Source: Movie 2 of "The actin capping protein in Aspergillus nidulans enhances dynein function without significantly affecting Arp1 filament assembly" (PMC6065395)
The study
The authors delete the capping protein subunit gene capA in the filamentous fungus Aspergillus nidulans and test what this does to the dynactin complex and to two processes that use the motor dynein, nuclear distribution and early-endosome transport.

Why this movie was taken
It is one of three matched movies (wild type, ∆p25, ∆capA) for comparing early-endosome behaviour in living hyphae. This one is the ∆p25 mutant, a comparison strain lacking p25, a subunit of the pointed-end part of dynactin. The single grey channel shows TagGFP2-RabA, expressed from the rabA promoter, which labels early endosomes. In the analysis, movements away from the hyphal tip are counted as dynein-mediated and movements toward it as kinesin-3-mediated. Cells were grown overnight and filmed at 37 °C. 30 frames, 0.1 s exposure, 0.3 s interval between frames; playback sped up 10-fold. Single panel; no clock or scale bar visible in the first and last frames, and the tip is not labelled.

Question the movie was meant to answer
Where are labelled early endosomes in a ∆p25 hypha, and do they move, and in which direction?

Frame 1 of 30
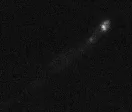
A fungal hypha grows at its tip and depends on long-range transport along microtubules, whose plus ends mostly face the tip in the apical region of A. nidulans. Early endosomes, marked here by TagGFP2-RabA, normally shuttle both ways: kinesin-3 carries them tipward, and dynein carries them back. From other work, dynein waits at the plus ends near the tip and picks up endosomes through dynactin and the Hook adaptor complex. The p25 subunit, at dynactin's pointed end, is needed for that link to endosomes but largely dispensable for nuclear distribution. Removing it should therefore leave delivery to the tip working while blocking departure.

The frame fits that imbalance. Most RabA signal is packed into an uneven cluster at one end of the hypha, almost certainly the tip although it is unlabelled, with its brightest part slightly behind the extreme end. The cluster is probably many endosomes too crowded to resolve. A weaker RabA-positive body lies a short way behind it, and the rest of the hypha carries only faint haze with no clear endosomes. One frame cannot show whether that body is travelling, or in which direction, or whether clustered endosomes ever leave; the next nine seconds test this.

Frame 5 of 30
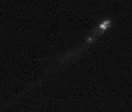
The endosomes at the presumed tip stay trapped but not frozen. Over about 1.2 s the RabA cluster keeps its place while its interior rearranges: the bright rear mass changes outline and the fainter front portion becomes a more distinct lobe. This is probably crowded endosomes jostling, perhaps while still held by kinesin-3 or microtubule ends, though vesicles moving in and out of focus could look similar. No RabA-positive body separates from the cluster and heads back along the hypha.

The weaker body behind the cluster also makes no sustained run. It shifts by only about a third of its own width, partly across the hypha, and then stays put. In other work, motor-driven early endosomes in this fungus travel at a few micrometres per second, so a run of this length should have carried it much farther. It is more likely drifting or tethered than carried by dynein. No tipward arrival is visible either, so the cluster's supply remains inferred.

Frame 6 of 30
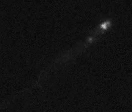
The endosome cluster keeps reshuffling without releasing anything. In 0.3 s its front lobe loses most of its distinctness, while the bright rear mass becomes more compact and gains signal on its tipward side. Some endosomes may have shifted within the cluster, or the lobe's members may simply have blurred into their neighbours, since small changes in focus could redistribute the RabA signal just as well. A blur lasting one interval does not show that the front group has gone. Even a real shift would be a local move inside the crowd, not a dynein-driven departure along the hypha.

The body behind the cluster barely moves, which further supports its being tethered or drifting. The faint specks behind it and behind the cluster are too close to the background to count as travelling endosomes. So far the hypha fits a failure of dynein to pick up its cargo without p25, although so short an interval could miss rare runs.

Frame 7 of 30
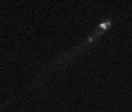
The endosomes remain held at the presumed tip, where the cluster keeps two parts. The front lobe is distinct again after only 0.3 s, dimmer and slightly farther forward than at frame 5: a small group of endosomes probably sits at the extreme end and blurs in and out as its members jostle or change focus. In the rear mass the RabA peak moves mainly across the hypha, with only a trace of movement away from the tip. A sideways change of this kind looks like local fluctuation, not net transport by either motor.

The body behind the cluster keeps its position and changes only slightly in shape and brightness, so it still shows no run. Faint haze between it and the cluster contains no discrete endosome that could be called a departure. Without p25, retention at the tip therefore continues, though 1.8 s of observation cannot exclude rare dynein-driven runs.

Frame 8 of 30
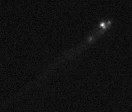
The endosomes at the presumed tip draw into tighter groups, but none leaves. In 0.3 s the rear mass loses the arm that reached toward the front lobe, and its RabA signal gathers into one compact, brighter peak with a weaker shoulder beside it. Several endosomes have probably bunched together or come into focus at once. New RabA recruitment is unlikely to account for so quick a change. The peak stays almost where it was, so this is not a dynein-driven step away from the tip. The front lobe persists as a separate, rounder spot, which supports a distinct small group lying ahead of the main mass.

The body behind the cluster looks dimmer and slightly drawn out along the hypha, but its centre shifts by less than its own width. That could be slight drift or defocus and is too small to call a run. Through 2.1 s, the endosomes still rearrange locally without visible export.

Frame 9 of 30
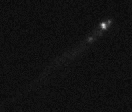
The endosomes in the rear mass now resolve into at least two bright groups, still crowded together just behind the presumed tip. The weaker shoulder of 0.3 s ago has become a second RabA peak almost as strong as the first, while the first shifts by a fraction of its width toward it. The single compact peak of frame 8 was therefore a passing arrangement, not progressive bunching. Endosomes probably jostled or came into focus beside it. Because the two groups lie obliquely across the hypha and stay in contact, this is not a departure by dynein.

The small group at the extreme end persists with little change. The body behind the cluster looks more compact again without moving along the hypha, so its stretching at frame 8 was not the start of a run. A faint patch just behind the cluster is too diffuse to count as an exported endosome. Retention without p25 holds through 2.4 s.

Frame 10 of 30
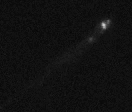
The endosomes at the presumed tip continue to shuffle locally, and this time the small group at the extreme end changes most. In 0.3 s it goes from one rounded spot to a drawn-out, partly divided shape, with its signal slightly closer to the main mass. At least two endosomes probably sit there and have moved apart or come into focus separately. The shift is less than the group's own width, so it gives no evidence of a dynein-driven run.

In the rear mass, the two RabA peaks of frame 9 blur into one oblique body with a dimmer maximum, so their clear separation was brief. No endosome emerges to account for the dimming, which makes rearrangement or defocus likelier than export. The faint patch behind the mass has sunk back into the haze and no spot has appeared farther down the hypha, so it gives no sign of a departure. The body farther back stays in place. Without p25, retention holds through 2.7 s.

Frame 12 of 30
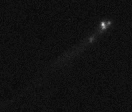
The endosomes at the presumed tip keep moving within a confined space, and over 0.6 s none is carried away. The small group at the extreme end is again one compact spot, so its divided shape at frame 10 did not mark a lasting separation. It has shifted slightly, mainly across the hypha, which fits jostling in the apical cytoplasm or a change of focus better than a dynein-driven run.

The rear mass resolves again into a bright RabA peak and a weaker, spread-out neighbour. This recurrence suggests that distinct groups persist even when they blur together, as they did at frame 10, and argues against one rigid aggregate. Behind the mass there is only haze, with no spot progressing down the hypha, so there is still no evidence of export. The body farther back becomes dimmer and more elongated, but its centre hardly moves. Through 3.3 s, local mobility without long-range departure remains consistent with failed dynein–endosome coupling.

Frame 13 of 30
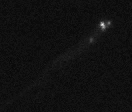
The endosomes at the presumed tip keep trading places within the crowd, and after another 0.3 s, at 3.6 s in all, still none has left. The rear mass now has a ragged outline, with small knobs around its main RabA peak and a broad link to its weaker neighbour. Several endosomes packed below the resolution limit could give that shape, though a ragged edge at a single moment is weak evidence for it. The peak moves by only a fraction of its width, and the faint fringe behind the neighbour stays joined to the mass, so neither shows a dynein-driven departure.

The small group at the extreme end holds its place, while the weak signal that linked it toward the rear mass fades. That probably reflects slight rearrangement or defocus, since no endosome is seen crossing the gap. The body farther back is smoother but essentially stationary, more like a tethered or idle endosome than one being hauled by either motor. The hypha behind it still shows only haze, so tipward delivery is also unseen.

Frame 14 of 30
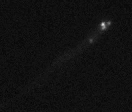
The endosomes at the presumed tip rearrange again without leaving, at 3.9 s. In the rear mass, the main RabA peak is rounder, and its weaker neighbour now forms a curved arm that lies mostly beside it across the hypha and slightly farther from the tip. Several endosomes probably lie along that arm, though refocusing of the same group could give this shape. The knobs and rear fringe of 0.3 s ago are gone and no endosome has emerged behind them.

The small group at the extreme end dims and spreads slightly toward the mass, as it did at frame 10, without an endosome crossing between them. The body farther back becomes compact and shifts slightly away from the tip, the direction dynein would pull. The shift is only a fraction of its width, within its earlier wobble, and would need to continue to count as a run.

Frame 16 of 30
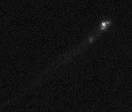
The endosomes at the presumed tip crowd closer together, but by 4.5 s none has been exported. The small group at the extreme end edges toward the rear mass by a little under half its own width, mostly in the first 0.3 s and more across the hypha than along it. The part directed away from the tip, about a quarter of its width in 0.6 s, is far slower than the runs of a few micrometres per second known from other work. The main RabA peak meanwhile stays put or shifts very slightly tipward, so the two are closing up, probably by local jostling or a change in focus.

The curved arm of frame 14 has become a weaker patch on the rear side of the main peak. It still touches the mass, so it is not a departure.

The body farther back stretches obliquely and then spreads slightly tipward, so its rearward shift at frame 14 did not continue. It still looks tethered or idle, as expected if dynein cannot engage endosomes without p25.

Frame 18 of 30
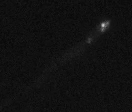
The endosomes at the presumed tip loosen and regroup by 5.1 s, but all stay within the apical crowd. The small group at the extreme end first presses against the rear mass, then spreads into a band running back beside it. Several endosomes probably lie along that band, although refocusing could also reveal vesicles already there. The main RabA peak becomes rounder and dimmer, and the weaker patch behind it lengthens rearward without detaching.

The body farther back shifts away from the tip by roughly half its width, mostly in the last 0.3 s, and looks lumpier, as if it holds more than one endosome. The main peak moves back by a similar small amount in that step, so shared movement of cytoplasm or hypha is at least as likely as dynein pulling one endosome. A real run would have to continue. Without p25, no export is visible yet.

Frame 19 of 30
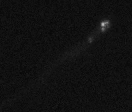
The rearward movement of 0.3 s ago does not become a run: by 5.4 s the body farther back has returned tipward by roughly half its width, cancelling most or all of that shift. The main RabA peak and the patch behind it also edge slightly tipward, so shared movement of cytoplasm or hypha probably contributes. The body moves more than they do, however, so some of its wobble is likely its own, as expected for endosomes on a loose tether. A single tipward step this small is no evidence for kinesin-3 either.

Within the crowd, the patch behind the main peak gathers into a rounder spot, still at the edge of the mass, so its rearward lengthening was not the start of a departure. The band beside the peak opens into two arms, one joining the peak to the group at the tip. Several endosomes have probably rearranged or come into focus there. Without p25, none is seen to leave.

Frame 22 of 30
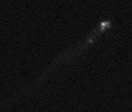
The endosomes stay confined at the presumed tip through 6.3 s, and the one that looked most ready to leave has not done so. The rounded RabA patch behind the main peak, nearly separate at 5.4 s, rejoins the mass within 0.3 s and ends dimmer, narrower and slightly closer to the peak. The main peak itself holds its place. Toward the tip, the two arms reorganise into a short shoulder on the peak and a curved outer group across the hypha, probably endosomes shifting or refocusing along the apical edge.

The body farther back changes from two faint lumps to one compact spot, then lengthens slightly, and its centre moves away from the tip by less than its width. This time the tipward lump fades while the rear lump stays where it was, so the centre's shift probably reports a change of brightness or focus between two unresolved endosomes rather than transport. Neither motor produces a visible run, consistent with endosomes that dynein cannot engage without p25.

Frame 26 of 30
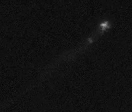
The endosomes keep regrouping inside the apical crowd through 7.5 s, and nothing departs. The RabA patch on the rear side of the main peak briefly rounds up, then spreads, and at 7.2 s a faint tail seems to trail from it back along the hypha. The tail is no stronger than the haze that has fringed the crowd all along, and at 7.5 s it has neither advanced nor yielded a separate endosome, so it is not evidence of a dynein-driven run. The main peak stays compact until the last step, then flattens and dims, while the outer group resolves into arms beside it, probably through local jostling.

The body farther back shows no net travel over 1.2 s, long enough for a typical run to carry it well away. It broadens into two faint parts lying mainly across the hypha, supporting the idea of two unresolved endosomes and making changes between them poor evidence of transport along it. Failed dynein engagement without p25 still fits.

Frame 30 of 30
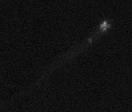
The crowded endosomes regroup once more without leaving, and the recording ends at 8.7 s with no run in either direction. The main RabA peak first splits into two side by side, then merges into one dimmer peak, and in the last 0.3 s gives way to a bright spot on the tipward side, a smaller one at the rear and weaker signal between. The brightest point thus steps tipward by about half an endosome's width, while the front edge of the crowd draws in slightly. The crowd's summed RabA signal hardly changes, so endosomes have probably spread out or changed focus within it rather than left. A faint fringe behind the mass at 7.8 s yields no travelling endosome.

The body farther back draws together and then dims, with no sustained travel. Compared with the start it lies about a third of its width farther from the tip, far too little for a motor-driven run.

Local mobility with persistent apical retention fits endosomes that dynein cannot engage without p25. Kinesin-3 delivery to the tip remains inferred, and one short recording cannot exclude rare runs.

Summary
In a growing hypha, kinesin-3 carries early endosomes toward microtubule plus ends near the tip, and dynein returns them using dynactin and a Hook adaptor. From other work, p25 is needed for the Hook adaptor to bind dynein–dynactin [PMC11042379], so its loss should permit arrival but block departure. This ∆p25 hypha fits that imbalance: from 0 to 8.7 s, most discrete RabA signal stays crowded at one end, presumably the tip.

The crowd is not frozen. A bright rear mass and a smaller group ahead of it separate by 2.1 s and remain distinct at 3.6 s. By 5.1 s the front group has closed up with the mass, and signal extends beside and behind the main peak; at 8.7 s that peak has given way to several dimmer spots. The crowd's total signal falls by about a quarter, mostly in the first half, with no endosome seen leaving; bleaching or focus may explain it. Patches that extend rearward never become travelling endosomes. A weaker body behind the crowd wobbles within about half its width and ends roughly a third of its width farther from the tip, while the rest of the hypha shows only haze.

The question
Most labelled early endosomes sit at the presumed tip, with one weaker body, possibly two unresolved endosomes, a short way behind. They move locally, but none runs away from or toward the tip; a run by an endosome only a quarter as bright as the weak body would have stood out from the haze. Frames 1, 8, 13, 18 and 30 show the persistent crowd; frames 18–19 give the closest approach to departure, not completed. In the matched wild-type recording, endosomes are spread along the hypha, and one runs away from the tip by about three endosome widths in each 0.3 s; the matched ∆capA recording also shows runs. Retention therefore follows the ∆p25 genotype in these three hyphae, though one hypha per strain cannot prove the cause. Crowding hides individual paths, 8.7 s could miss rare runs, and tipward delivery is inferred. Its absence here is not surprising: in other dynein-pathway mutants tipward runs are also rarer, probably because cargo is already blocked at the tip [PMC9802684].

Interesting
First, the crowd rearranges within 0.3 s yet stays together. Its endosomes may be loosely confined, perhaps by kinesin-3 or plus ends, rather than fused into an aggregate. Confidence is moderate because focus changes could mimic rearrangement. Fast volumetric imaging, photoactivation of a few endosomes, and microtubule depolymerization would test this.

Second, the body behind the crowd stays near one place for the whole movie. It might be tethered, lack an active motor, or be held by another organelle; my confidence that it makes no long run is high, but the cause is a guess. Its slight rearward shift is partly a change in brightness between two unresolved parts. Co-imaging microtubules, kinesin-3 and septin or nuclear markers would help.

Third, the brightest mass usually lies slightly behind the extreme end, with a smaller group ahead. This might reflect microtubules ending at different distances from the apex, or exclusion by apical secretory vesicles. Confidence is low from one hypha, and the arrangement blurs by the end; plus-end and Spitzenkörper markers across many hyphae would test it.

